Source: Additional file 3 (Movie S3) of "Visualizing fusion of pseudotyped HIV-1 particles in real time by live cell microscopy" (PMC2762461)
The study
The authors make HIV-1 particles carrying the envelope protein (Env) of ecotropic murine leukemia virus and two fluorescent labels, YFP on Env and mCherry on the matrix (MA) domain of Gag, which lines the inside of the viral membrane. They film the particles meeting living cells to study fusion at the plasma membrane and what follows it.

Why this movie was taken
It is one of three matched recordings of the same kind of experiment: bright field (file 1), Env.YFP (file 2) and, here, MA.mCherry only, shown in grey. Particles with fusion-competent Env were stuck to fibronectin-coated glass, and a DFJ-8 cell, which carries the receptor for this Env, settled on top at 37°C. The cell itself is not labelled and its outline is not drawn. Epifluorescence, single focal plane at the glass; one panel; one frame per minute for 20 min, starting when the cell attaches. No scale bar or printed clock.

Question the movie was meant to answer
How is the matrix label distributed while a cell settles onto the particles, and does that distribution change over time?

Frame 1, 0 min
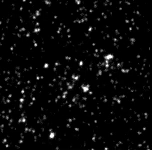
The system is a field of HIV-1 particles bound to fibronectin, with a living DFJ-8 cell just beginning to settle on them. Each particle is a core inside a lipid envelope; MA.mCherry lines the envelope's inner face, and murine leukemia virus Env studs the outside. From other work, this Env binds the cell's cationic amino acid transporter (mCAT-1), then rearranges to merge the viral and cell membranes. Fusion would place viral Env in the plasma membrane and open the particle interior to the cytoplasm. Matrix could then stay with the membrane, leave with the core or disperse, so the label tests what happens to the particle's inner shell. Uptake by endocytosis could also move the signal, without fusion at the surface.

At attachment, the matrix is still packaged in discrete particles: compact spots lie scattered across the glass, with dark gaps and no visible diffuse pool between them. Their brightness varies widely, probably because some particles carry more labelled Gag and because the largest, irregular patches are clumps of virions too close to resolve. Matrix alone does not reveal where the cell touches, and one frame cannot show whether any particle has been bound, moved or fused.

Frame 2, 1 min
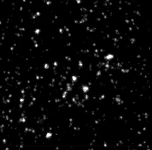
The cell is probably already pulling on the particles around and beneath it as it flattens. The strongest rearrangement forms a belt round the central clumps, chiefly above them and in a broad band below: within a minute, spots there have vanished, shifted by several particle widths or regrouped. The matched bright-field recording shows wavy protrusions from the rounded cell reaching into these zones. Beneath the cell body the change is milder, with large clumps holding and a few patches tightening. Most particles on the bare glass beyond the cell keep the same arrangement, so stage drift cannot explain the change.

Two forces could be responsible. Env bound to mCAT-1 could couple particles to a membrane that actin is moving, or the spreading cell could tug the fibronectin through its integrins. Small changes of height could also alter some spots' brightness.

MA.mCherry remains punctate and about as bright under the body, so the matrix is still held together. The matched Env.YFP signal at particles there has already fallen by about half, but not on bare glass. That fits early Env loss to the cell membrane, although acid uptake compartments could also dim YFP; matrix alone shows neither.

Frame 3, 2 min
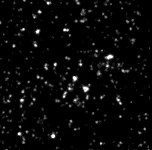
The cell is now reaching particles farther out, and its edge is probably pulling on them. Most particles in the middle of the field, including the largest clumps, have held position, whereas a broad outer zone on one side has been rearranged, with neighbouring spots shifted by several particle widths. The matched bright-field recording shows ruffles over this same zone. A bright cluster there seems to have travelled whole: as it vanished, a compact spot of nearly equal matrix signal appeared several of its own widths farther out, and the matched Env.YFP signal made the same jump, so envelope and matrix moved together. Most particles along the opposite margin, on bare glass, barely moved, so the forces remain local.

The directions differ, with some groups tightening and others separating. This argues against one steady inward flow and fits protrusions that push, pull and let go, though that is a guess. The quiet middle lies beneath the cell body, so firmer adhesion explains it better than lack of contact.

Matrix moves as discrete packets and no diffuse pool is visible, so MA.mCherry gives no sign yet of widespread release. Matrix alone leaves fusion undetermined.

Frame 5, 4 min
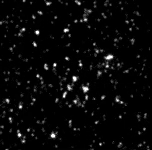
The cell is probably still remodelling its contacts, pulling hardest along one outer flank and in bursts rather than steadily. On that flank, two faint neighbours tightened into one compact spot by 3 min. In the next minute a bright particle shifted by two to three particle widths, partly away from the middle of the field, another pair closed into a single elongated patch, and a nearby bright spot faded or merged. The large central clumps stayed put. The matched bright-field recording shows ruffles and folds on this flank, so brief tugs by protrusions or integrin-linked actin fit.

On the other side, a short chain of particles kept its place until 3 min, then lost about half its matrix signal within a minute. This chain lies on bare glass beyond the cell's edge, and its matched Env.YFP signal did not fall, so fusion is an unlikely cause. Some virions may have detached, or the chain may have shifted focus.

In the matched Env.YFP recording, a diffuse veil covers the cell by 4 min, which fits viral Env entering its membrane. MA.mCherry shows no comparable veil: beneath the cell the matrix remains in discrete packets.

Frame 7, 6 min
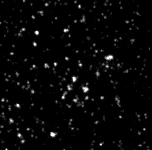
The cell is probably still gripping and letting go of particles at its edges. On the flank noted earlier, a loose string of particles bunched into a speckled group by 5 min. A minute later it had scattered into separate spots, most of them farther from the middle, leaving a nearly empty strip behind. Two bright neighbours also moved outward by 5 min and then barely moved, so the pull is brief. Outward travel fits an advancing protrusion carrying bound virions, or matrix stretched by adhesions; a steady inward actin flow fits less well.

Elsewhere, a spread-out clump condensed into a smaller, dimmer wedge. On the opposite side, a bent chain straightened into a streak by 5 min, then kinked and dimmed, as if tension rose and then relaxed. The central clumps held firm.

The speckled haze at 5 min resolved into discrete spots, so it was probably crowded or moving particles rather than released matrix. The dimming could reflect lifting or dispersal as well as matrix loss, so fusion remains undetermined.

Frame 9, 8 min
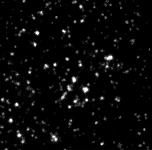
The cell is probably still reworking its grip, and the pull now loosens one of the heaviest virus clumps. This outlying clump shifted by less than half its width by 7 min, then opened into several unequal packets by 8 min. The matched bright-field recording shows the cell's thick edge lying across it then, so an actin-driven membrane or shifting fibronectin may be teasing many virions apart. The packets are individually dimmer, but their summed signal does not fall, so the light is spread out and matrix loss is not needed to explain it.

Elsewhere the opposite happens: the kinked chain drew up into a short, compact clump by 7 min and stayed so, which fits released tension or active gathering. Several elongated doublets likewise became single spots, while the large central clumps held their place.

On the active flank, one bright spot blurred into a faint patch at 7 min and partly sharpened again at 8 min, with weak grainy signal nearby. Brief lifting or motion explains this reversal better than lost matrix. Most MA.mCherry remains punctate, so the signal still cannot separate fusion from handling or uptake of intact particles.

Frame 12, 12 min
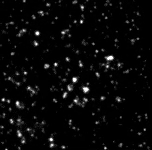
The cell is probably still pulling virus clusters apart and together, mostly along one lower flank. The heavy outlying clump that looked loosened at 8 min was one bright, compact spot by 9 min, moved outward by 11 min, and split into two bright packets by 12 min. Near the centre, a rod of particles that had leaned toward a fainter, separate neighbour shortened again by 9 min. The neighbour was drawn out toward it as a thin streak, then became a distinct doublet by 12 min. A brief pull on the pair fits.

On the active flank, grainy signal at 11 min filled a nearly empty gap, then resolved into dim, discrete spots, while a bright neighbour became a dimmer doublet. Similar grain rose beneath the rest of the cell but not on bare glass, and the matched Env.YFP veil rose and dropped at the same two times. A shared change of focus or image processing therefore explains it better than matrix released from one clump, although it may have revealed particles already there.

The main central clumps held firm, so MA.mCherry still reports mechanical redistribution, and matrix alone leaves fusion and uptake unresolved.

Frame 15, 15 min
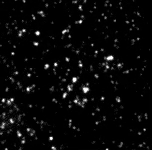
The cell is probably still gathering and teasing apart virions on the active flank, with the pull again coming in short bursts. There, a bright comma-shaped clump drew in its tail, then crept outward over two minutes until it nearly touched two neighbours. It dimmed at 14 min and mostly recovered by 15 min, so a height change fits better than lasting matrix loss, although faint spots trailing behind may be virions left on the way. A nearby chain broke into faint pieces, while a branched cluster condensed by 13 min and kept its bright head. The two packets from the outlying clump moved farther apart by 13 min, then nearly stopped, as if a link had stretched and given way.

Weak signal now fills gaps between spots on this flank, strongest at 15 min. Released MA.mCherry could contribute, but the haze is patchy and its hatched texture looks like a processing effect, so crowded or out-of-focus particles are likelier. Bright packets persist within it and the central clumps held firm. From matrix alone, fusion and uptake remain unresolved; the test is whether the haze lasts and spreads smoothly.

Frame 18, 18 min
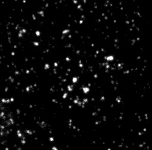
The cell is probably still reshuffling virions on the active flank, while the rest of the field has nearly settled. The clump that had crept up to two neighbours held its place at the inner end of their row. A narrow gap opened beside it by 16 min, and the middle packet stretched and joined the outer one by 18 min, leaving the inner clump distinct. Just below, a loose group closed into a short bar by 17 min. Such small exchanges of partners fit local tugging by the membrane or by adhesions to fibronectin, now over shorter distances.

The haze thins by about a quarter at 16 min but lingers to 18 min as a patchy, textured veil in the same corner. It lasts without spreading smoothly, so the test is not decisive: crowded or out-of-focus virions remain likelier, but a little dispersed matrix cannot be excluded. One bright clump there dimmed and stretched into unequal parts at 18 min, which could be separation, lifting or some matrix loss.

Central clumps remain compact, so most matrix is still held in packets. That does not exclude fusion, because matrix could stay clustered at the membrane afterwards.

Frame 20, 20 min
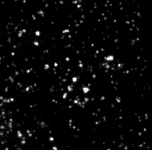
The cell is probably still teasing virus clumps apart at the end of the recording. On the active flank, the outer head of the three-part row pulled away by 19 min and moved to the limit of the field, where part of it may be out of view. Separate spots now lie at that end, one trailing sideways by 20 min, while the inner end stayed anchored. The stretched clump below resolved into two spots, then a short string, so separation explains its 18 min dimming better than matrix loss. A nearby doublet pivoted about one end. At the cell's upper edge in the matched bright-field recording, a bright particle broke into dim spots by 19 min, and one of these had moved off by 20 min.

The veil thinned as spots sharpened. Over 20 minutes, MA.mCherry was locally rearranged but stayed punctate, and particles beneath the cell body kept over 90% of their mean signal. At Env.YFP spots in the same area, the matched signal fell to about a third while a diffuse membrane veil appeared. Fusion with matrix retained in packets is thus the likelier reading for many particles, although uptake of intact particles remains possible.

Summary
HIV-1 particles held on fibronectin carry MA.mCherry under an envelope studded with Env. A DFJ-8 cell settling on them can bind Env through its receptor and grip fibronectin through integrins, so actin-driven forces can probably move virions by either route. At 0 min, matrix lay in scattered spots and clumps. By 1–2 min, particles in a belt round the central clumps and then on one outer flank had shifted or tightened, while most on bare glass barely moved. The matched bright-field recording shows ruffles over these zones. From 4 to 8 min, movement came in bursts, mostly on that flank, where the cell's thick edge advanced outward. A heavy outlying clump loosened at 8 min, regathered, split by 12 min and remained as two packets. From 15 to 20 min, the flank kept exchanging virions beneath a patchy haze, while most other particles changed little.

Matrix alone identified neither fusion nor uptake. The matched Env.YFP recording makes fusion likely: at Env spots beneath the cell body the signal halved within a minute and fell to about a third by 20 min, as a diffuse veil formed over the cell from about 4 min. Env on bare glass hardly changed.

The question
The movie answers the question about distribution. MA.mCherry is punctate at 0 min and still largely punctate at 20 min, with the main central clumps retained. The distribution changes by local shifting, tightening and splitting: first round the settling cell, then mainly on the active flank, as the 8, 15 and 20 min frames show. Particles beneath the cell body keep over 90% of their mean matrix signal. The haze is limited to cell-covered glass. At 11 min it rose and fell with the Env.YFP veil, so it is weak evidence for matrix release.

What follows at the membrane is only partly answered. Env loss with matrix retention fits fusion that leaves matrix in packets. Uptake of intact particles remains possible, since acid compartments can dim YFP, and weak dispersed matrix could escape detection.

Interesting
1. Beneath the cell, Env leaves its spots while matrix stays packeted. Matrix may remain clustered after fusion, perhaps most easily in immature particles; that is a guess. Another recording from this study shows one particle losing Env and then its matrix signal, so the outcomes may differ. Test: compare fusion-defective Env and mature versus immature particles, with both labels tracked per particle.

2. One flank loses scattered particles from its inner part and gathers clumps farther out, in bursts, as the cell's edge passes. Outward protrusion fits, but bright field also shows an edge at that corner at 0 min, so traction from a second cell cannot be excluded. Test: label membrane and actin, image every few seconds and inhibit actin or myosin.

3. Some particles dim without moving, but this is strongest away from the cell: on bare glass the mean matrix signal at spots falls by about half. Bleaching or focus is therefore likelier than matrix loss after fusion. Test: cell-free bleaching controls, using TIRF or confocal stacks.

